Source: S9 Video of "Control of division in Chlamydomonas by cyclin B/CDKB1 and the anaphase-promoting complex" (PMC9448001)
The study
The authors use live imaging, biochemistry and temperature-sensitive mutants to study mitotic regulators. Chlamydomonas divides by multiple fission: a large mother cell divides several times in quick succession inside its own wall.

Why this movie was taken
To follow two proteins together in the same living cells. The cells carry no cell-cycle mutation named by the authors. CYCB1, the only cyclin B, is tagged with GFP at its own gene; EB1, which binds the plus ends of growing microtubules, is tagged with mScarlet. Cells were synchronised by a 12 h light/12 h dark cycle, collected at about 11 h, and imaged in agarose at 27°C. Panels, left to right: DIC with clock; EB1-mScarlet; CYCB1-GFP (chloroplast background subtracted, smoothed in z); chloroplast autofluorescence; overlay of CYCB1-GFP (green) and EB1-mScarlet (magenta). EB1 and GFP are maximum projections of 15 planes. 100 frames, 1 min apart by the caption (Methods says 2 min); the clock runs 00:00 to 01:39, apparently hours:minutes although the caption says min:sec. No scale bar is visible in the frames supplied.

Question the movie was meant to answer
How do the CYCB1 and EB1 signals relate to each other in place and time as cells divide?

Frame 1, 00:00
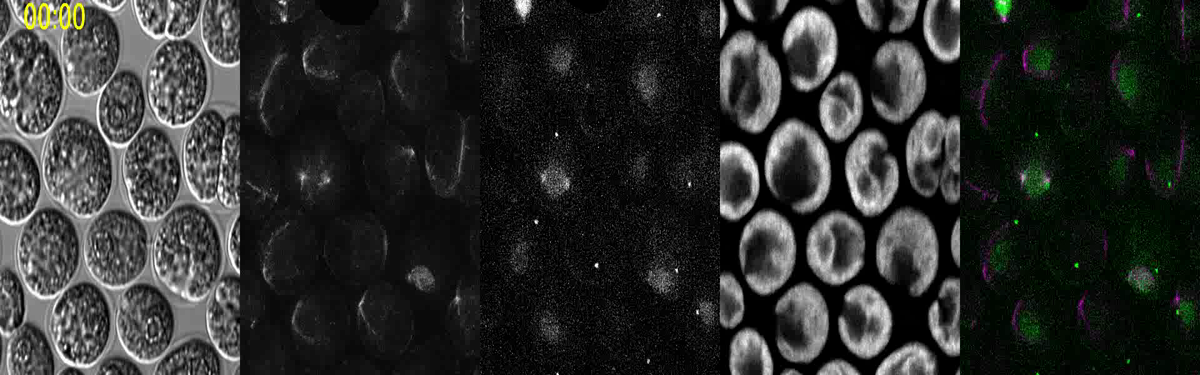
Each cell is a Chlamydomonas mother that has grown through the light period and is starting multiple fission, in which rapid rounds of DNA replication, mitosis and cleavage occur inside one wall. The single cup-shaped chloroplast, seen by its autofluorescence, fills much of the cell around a pocket of cytoplasm holding the nucleus; the round dim area within the thick part of some cups is probably the pyrenoid. From other work, cyclin B with its CDK partner drives mitotic entry, and its destruction by the anaphase-promoting complex allows exit. EB1 rides growing microtubule plus ends, so it reports where microtubules are assembling. Filming both asks whether cyclin B rises and falls in step with spindle assembly and cleavage.

The culture is synchronised only loosely. Most mothers look undivided, and many carry EB1 as an arc along one side of the cortex, as expected of interphase-type microtubules. Several of these also hold a diffuse, nucleus-sized patch of CYCB1, so cyclin has probably accumulated before the spindle forms. One large central cell is further on: two EB1 foci flank its CYCB1 patch, probably poles of an assembling spindle. Another, lower down, has compact EB1 overlapping CYCB1, consistent with a formed spindle. Other cells show little CYCB1, so they have either not yet made it or already destroyed it.

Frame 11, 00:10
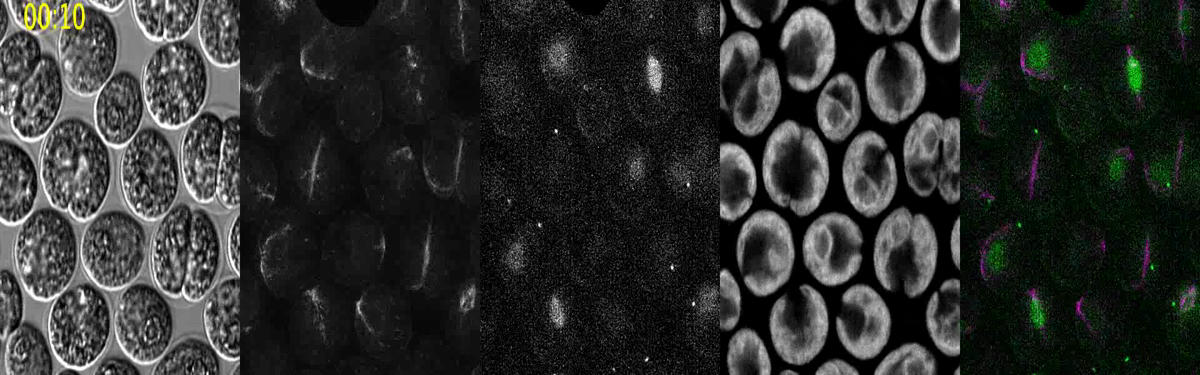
Two mothers leave mitosis and begin cleaving, and in both CYCB1 disappears as EB1 shifts from spindle to furrow. In the central cell, the two EB1 poles give way to a short bar between them by 00:01, supporting the earlier spindle reading. CYCB1 is already fading at 00:03 and near background by 00:05, while EB1 forms a line across the former spindle axis. The lower cell loses its compact spindle and CYCB1 by 00:03. EB1 then extends from one edge across the cell, and by 00:10 a cleft divides the body and notches the chloroplast. Such rapid loss fits cyclin destruction by the anaphase-promoting complex. The EB1 line that follows is probably the phycoplast, the microtubule array that in other studies of Chlamydomonas and its relatives forms at the division plane and may help the furrow move inward [PMC9026201].

Two other mothers are moving toward mitosis. Their CYCB1 patches brighten and narrow into elongated bodies while EB1 leaves the cortical arc for a line or scattered foci beside them, probably a prophase reorganisation. The field-wide GFP dip at 00:02 recovers at once, so it is not degradation.

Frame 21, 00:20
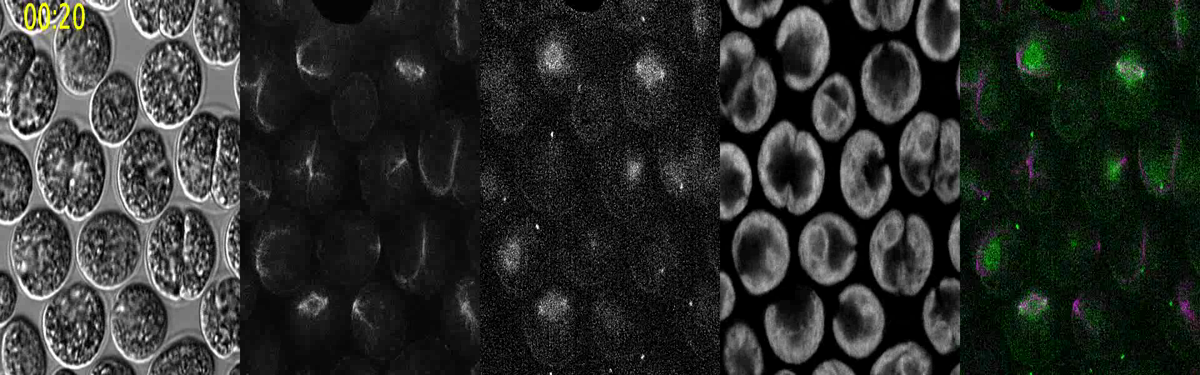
Two mothers complete spindle assembly almost together, with CYCB1 still present as the spindles form, which supports the prophase reading of their earlier narrow bodies. In the upper and lower cells, CYCB1 rounds up as EB1 gathers into two pole-like foci beside or flanking it by 00:16-00:18. By 00:20, EB1 forms a compact bar through the CYCB1 patch, so growing microtubule ends now fill the spindle region. Pole separation takes several minutes, but the last step takes about two. In the lower cell a faint cytoplasmic haze also appears, so some CYCB1 may be escaping the nucleus, although background GFP is higher too. In other work the Chlamydomonas nuclear envelope persists but opens large polar holes, and nuclear proteins escape for a few minutes at mitosis [PMC8081180].

A mother at the lower right edge goes first: EB1 is compact on its CYCB1 at 00:10-00:12, cyclin is near background by 00:16, and an EB1 line follows. Right of centre, another seems to be preparing: its CYCB1 patch shrinks and brightens as EB1 concentrates beside it.

The central cell cleaves without a distinct CYCB1 patch. Its chloroplast notch deepens while its EB1 line becomes branched, probably as furrow microtubules reorganise.

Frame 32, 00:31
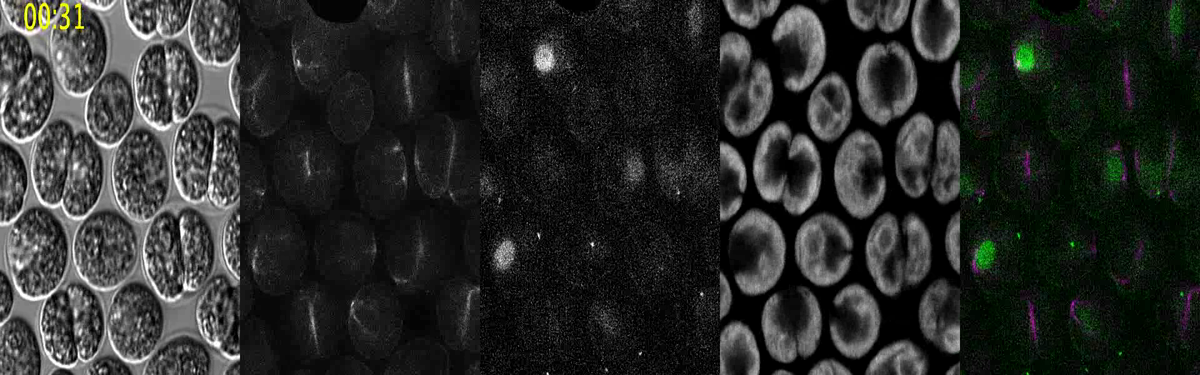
Both mothers with spindles exit mitosis, and destruction of CYCB1 again comes before furrow building. At 00:22 EB1 still marks each spindle within a CYCB1 patch. By 00:24 CYCB1 is near background and the spindle has been replaced by a faint EB1 line, in the upper cell running across the former spindle axis. Neighbours keep their CYCB1, so the abrupt loss is set within each cell, as expected if its anaphase-promoting complex switches on. The EB1 line then strengthens, and a cleft is visible in both cells by about 00:27. Low cyclin-CDK activity probably permits this microtubule reorganisation.

Two mothers on the left move the other way: CYCB1 brightens and condenses into compact, probably nuclear bodies, consistent with late prophase. The upper one's EB1 arc shrinks by 00:31, while the lower one's is still clear. The mother right of centre keeps CYCB1 for at least half an hour before its EB1 splits into two foci at about 00:30-00:31, probably separating poles, so prophase length varies.

The central cell's chloroplast notches deepen from both sides, showing that splitting this organelle takes far longer than clearing cyclin.

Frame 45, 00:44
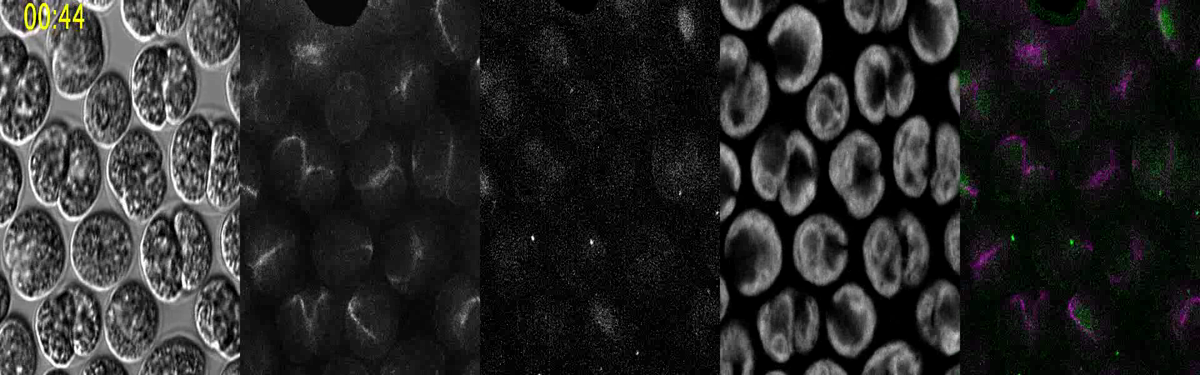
Three mothers pass through mitosis within about ten minutes of each other, and each loses CYCB1 as its spindle gives way to post-mitotic microtubules. In the upper left mother and the one right of centre, EB1 foci are distinct at 00:33 and a compact spindle is present by 00:35. The mother right of centre therefore had a long prophase, not a block. The lower left mother follows, with a spindle at 00:38-00:40. In both left-hand cells CYCB1 stretches to match the spindle, so some is probably in or around it; the haze beside the upper one may be cyclin spreading into the cytoplasm.

CYCB1 then falls to near background, by 00:38 right of centre, 00:42 in the lower left cell and 00:44 in the upper, probably through anaphase-promoting complex activity. EB1 regrows as an oblique line in the lower and right-of-centre cells, probably the coming furrow; the upper cell still has a diffuse cluster.

The central cell already resynthesises cyclin: two faint CYCB1 patches, probably one nucleus per daughter, appear by about 00:34, half an hour after it lost the first, and lie beside its persisting EB1 line. That line now curves along one daughter, and the bottom cell's opens into a V, suggesting that daughters are building separate arrays. At the upper right edge, a mother retains an elongated CYCB1 body beside an EB1 line, probably preparing for mitosis.

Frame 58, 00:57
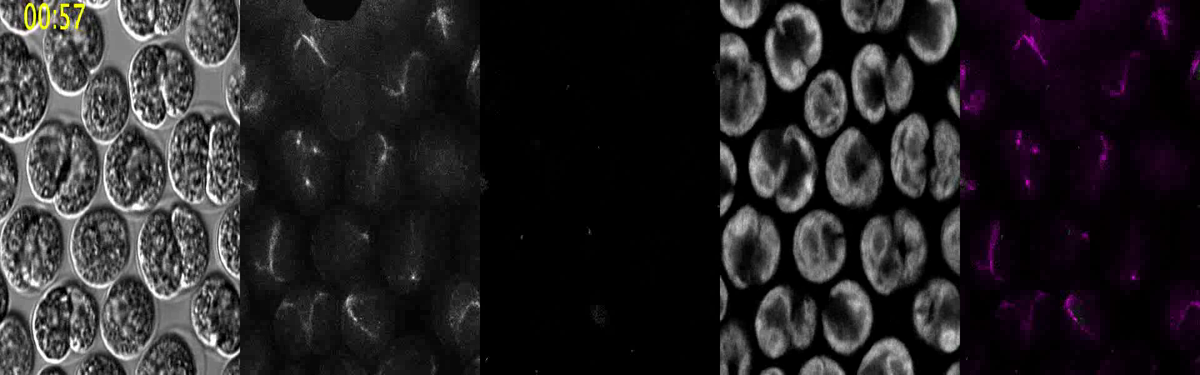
The central cell moves from cyclin resynthesis into its second mitosis. Its two CYCB1 patches become clear by 00:48-00:50, probably one nucleus per daughter. EB1 then leaves its curved line for paired bright foci by 00:57, probably poles of two spindles forming almost together. Cyclin destruction must have been switched off long before this, with little sign of intervening growth, as multiple fission requires. A two-daughter cell at the upper left edge, already cleaving when filming began, also holds paired CYCB1 patches and forms bright EB1 bodies at 00:56. The upper cleaving cell may be following, with a weaker patch.

The mother at the upper right edge completes its preparation: EB1 becomes foci, then a compact spindle overlapping CYCB1 at 00:53-00:55, and splays out by 00:57, suggesting mitotic exit. Its CYCB1 patch is smaller but still present at 00:56; then the whole GFP channel goes dark at 00:57, even inert specks.

The two left-hand mothers now cleave, their EB1 lines accompanying new clefts and chloroplast notches. A lower mother keeps CYCB1 beside an EB1 arc through 00:55, apparently still before spindle assembly.

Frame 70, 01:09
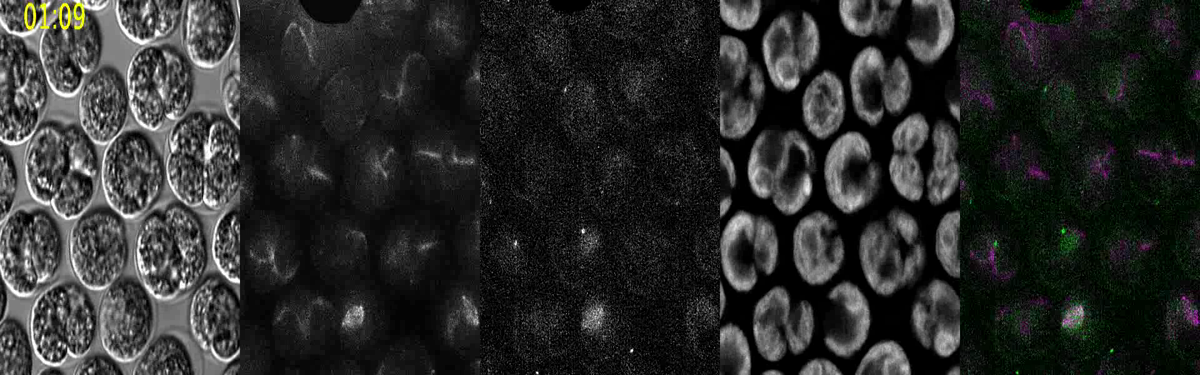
Second-round divisions now repeat the cyclin-to-furrow sequence, so the whole module resets between cleavages. Once GFP recovers at 00:58, the central cell's two CYCB1 patches are visible again. EB1 compacts into a round cluster in one daughter and a bar in the other at 00:59-01:02, probably two spindles seen at different angles. The patches fade to near background by about 01:03, EB1 reforms as a short bar by 01:05, and new clefts follow. The right-hand cell that cleaved at 00:10 behaves similarly: EB1 compacts near a weak CYCB1 patch, cyclin fades, and a line appears by 01:09. These patches are dimmer than in most undivided mothers, perhaps because cyclin is shared between smaller nuclei. At the upper right edge, the mother that had a spindle has lost its CYCB1 by 00:58, as EB1 becomes a line.

At the right edge, a two-daughter cell is quartering. Its CYCB1 haze fades, then from about 01:01 EB1 runs across both daughters, roughly perpendicular to the first cleft, suggesting coordinated furrows.

The lower mother, meanwhile, holds strong CYCB1 until EB1 forms flanking foci at 01:06-01:07 and a compact spindle by 01:09. Slow accumulation may have delayed this spindle, since its CYCB1 was still brightening as the interval began. The small mother above it slowly gains CYCB1, probably approaching mitosis.

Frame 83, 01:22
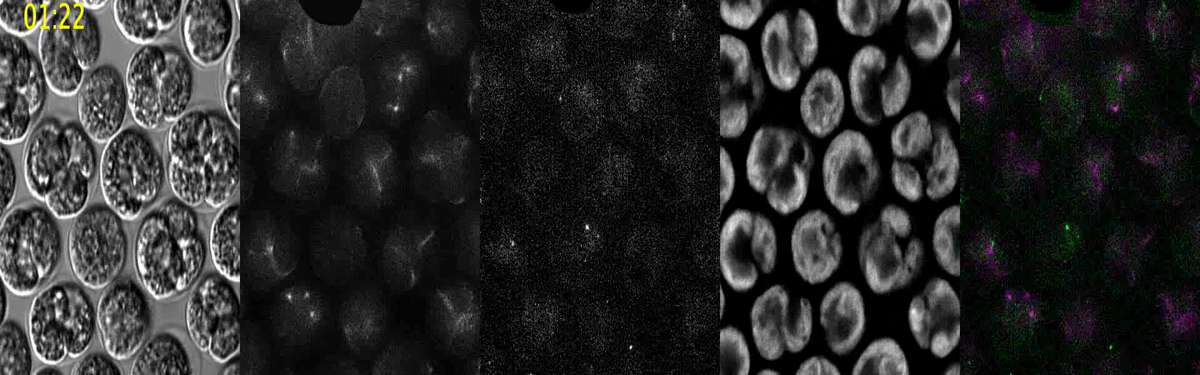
The last large undivided mother low in the field exits mitosis as the earlier ones did. Its compact EB1 spindle breaks into spots by 01:11 while CYCB1 dims, and cyclin is near background by 01:13 although the neighbouring small mother keeps its patch. EB1 then radiates as a star-like array before spreading thinly. I see no clear cleft yet, so cyclin loss again comes before visible furrowing.

The two mothers that formed spindles together around 00:20 now start their second round nearly in step. In each, the post-mitotic EB1 lines give way to bright foci by 01:20-01:22, over faint CYCB1 haze. These are probably spindle poles, about an hour after the first spindles. Two separate mothers thus kept the same pace through a whole round, so the interval between divisions is probably set inside each cell and similar among cells.

In the quartering cell at the right edge, the sharp EB1 bar becomes diffuse as its lobes grow more distinct, suggesting that furrow microtubules disassemble once cleavage is well advanced. In the small mother just below the centre, the EB1 arc disappears by 01:22 and CYCB1 begins to dim. No spindle is resolved, but arcs vanished in other mothers just before their spindles assembled, so it is probably entering mitosis.

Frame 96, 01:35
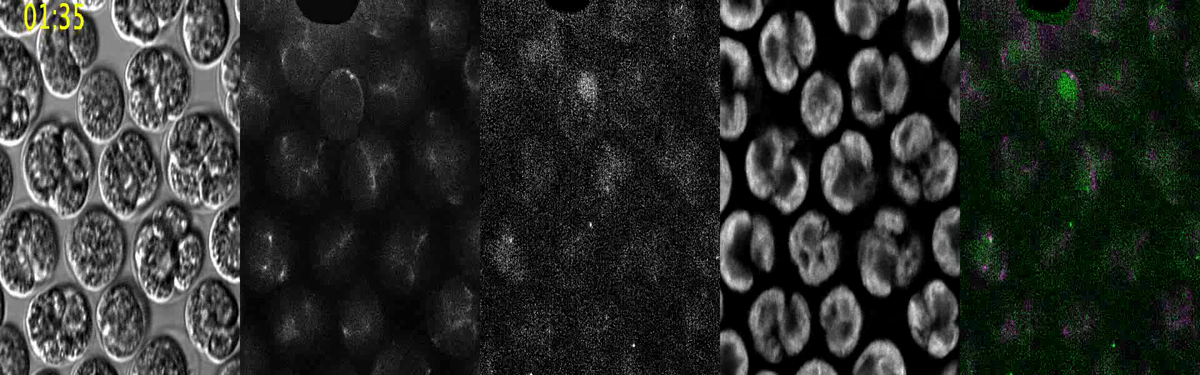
The two mothers that divided in step around 00:20 now complete their second mitosis, still together. In the lower one, the foci become two parallel EB1 bars at 01:24, evidently one spindle per daughter. The upper one has its own pair of EB1 bodies at 01:23-01:26. All of these break up at about 01:27-01:28, so the sisters share mitotic timing and the two mothers have not drifted apart. The faint CYCB1 haze is gone from both by 01:28. In the upper mother EB1 becomes a thin line, and a new notch divides one chloroplast lobe by 01:31.

The lower left mother starts its second round: paired EB1 foci appear by 01:33-01:35 over a CYCB1 haze, again nearly an hour after its first spindle. The small upper mother gains a bright, probably nuclear CYCB1 patch from about 01:24, with an EB1 spot at the nearby cell tip, so it is probably approaching mitosis.

The small mother just below the centre passes through mitosis with little to show for it. Its CYCB1 fades to near background by about 01:28-01:30 while EB1 forms only a weak cluster, perhaps a dim or deep spindle. From 01:33 EB1 builds an oblique line as its chloroplast becomes more lobed, so cyclin loss again comes before the furrow array.

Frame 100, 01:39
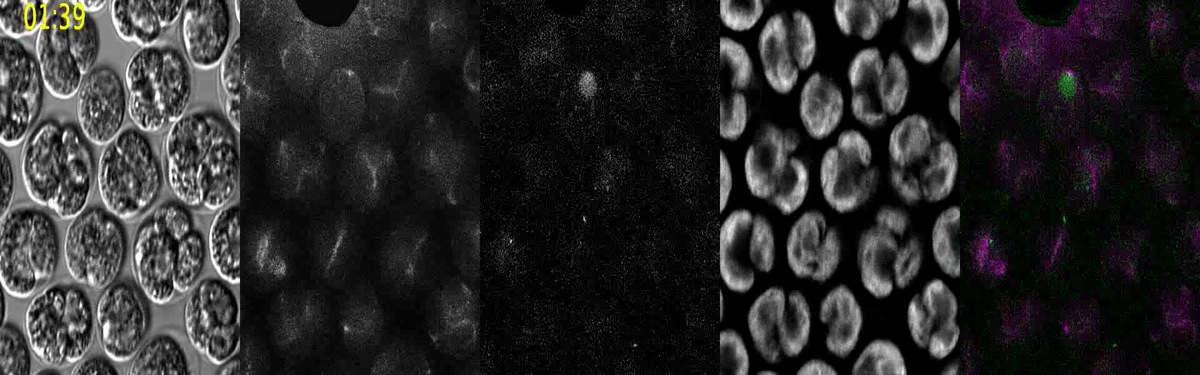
The lower left mother completes its second-round spindles as the movie ends. Its paired EB1 foci compact by 01:37-01:38 into a bright bar in one daughter and a rounded cluster in the other, probably two spindles seen at different angles, and both are still compact at 01:39. A weak CYCB1 haze overlaps them and looks fainter in the last frame, but the whole GFP channel dims then, so there is no good evidence that cyclin destruction has begun.

Below the centre, the mother that had begun an oblique EB1 line straightens and strengthens it by 01:38, while its chloroplast notch sharpens. Furrow microtubules therefore seem to keep growing in a cell with no detectable CYCB1.

The small upper mother still holds nuclear CYCB1 and an EB1 spot at its tip but has no spindle, so it probably remains in prophase. Its patch persists as the background drops, confirming real cyclin. Across the movie, CYCB1 accumulates before spindle assembly, overlaps the spindle and falls as the spindle breaks down, before furrow arrays mature. The clearest second-round cells follow the same order.

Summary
Chlamydomonas mothers grown through the light period divide by multiple fission, repeating one module inside the mother wall. CYCB1 accumulates in a probably nuclear patch while EB1 marks a cortical arc. EB1 then gathers into pole-like foci and a compact spindle overlapping CYCB1. CYCB1 vanishes within a few minutes, and EB1 regrows as a line, probably the phycoplast, where the cell and its cup-shaped chloroplast cleave.

The central cell and a lower neighbour exited mitosis by 00:05. Two mothers formed spindles together at 00:20 and had lost CYCB1 by 00:24. Three more divided at 00:33-00:44, and others later. Second rounds began without obvious growth between: the central cell regained two CYCB1 patches from about 00:34 and formed two spindles at about 01:00, and the 00:20 pair formed new spindles at about 01:23-01:24. Rounds were thus roughly an hour apart by the clock. The 1 min interval is more likely than the 2 min in Methods: compact spindles last about 3-5 frames here and about 3 min in the paper's 10 s recording of EB1. At 01:39 one small mother still held CYCB1 without a spindle.

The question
The movie answers clearly for first divisions and partly for later ones. CYCB1 precedes the spindle (00:00), overlaps EB1 poles and spindle (00:20), and is near background by 00:24, before EB1 furrow lines strengthen and clefts appear at about 00:27. The two proteins therefore share the mitotic region but not the furrow: cleaving cells at 00:20 and 01:39 have strong EB1 lines without a distinct CYCB1 patch. The separation is not absolute in time, because the central cell's CYCB1 returns from about 00:34, in patches beside an EB1 line that still persists. The clearest second rounds follow the same order, but their cyclin is faint, the GFP channel is dark at 00:57, and background later varies. Maximum projection cannot show whether CYCB1 binds spindle microtubules, and correlation cannot show that its loss permits furrowing.

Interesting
1. CYCB1 looks weaker in second rounds than in most first rounds. Cyclin may simply be shared among more nuclei: in the paper's single-cell recording of CYCB1-GFP through three divisions, peak local concentration falls to somewhat over half after the first round while total signal shows no steady fall. I am moderately sure of the dimming here, but bleaching and depth could contribute, and one small first-round mother was also dim. Measuring summed GFP per nucleus against a stable nuclear marker, including in cells first illuminated at their second round, would test this.

2. CYCB1-positive prophase varies: the lower mother took about 45-50 minutes from faint CYCB1 to its spindle at 01:09. Others formed spindles at 00:20-00:35, but were already positive when filming began, so their prophases have only minimum lengths. The lower mother's CYCB1 kept rising for most of that time, so slow accumulation could explain the delay; CDK activation or completion of replication could also set entry. I am fairly sure of its slow rise but not of the cause. Comparing CYCB1 concentration at pole separation across mothers, with a CDK activity sensor or replication marker, could separate these.

3. Sister spindles form and break up nearly together (01:24-01:28), while adjacent mothers keep CYCB1 as a neighbour loses it. Sisters may share cytoplasm through incomplete clefts or inherit a common timer. Two separate mothers in step at 00:20 were still in step an hour later, so similar timers could suffice without shared cytoplasm. I am moderately sure of the synchrony, from few cells. Photobleaching a diffusible marker in one daughter would test for exchange; if there is none, a common timer is more likely.

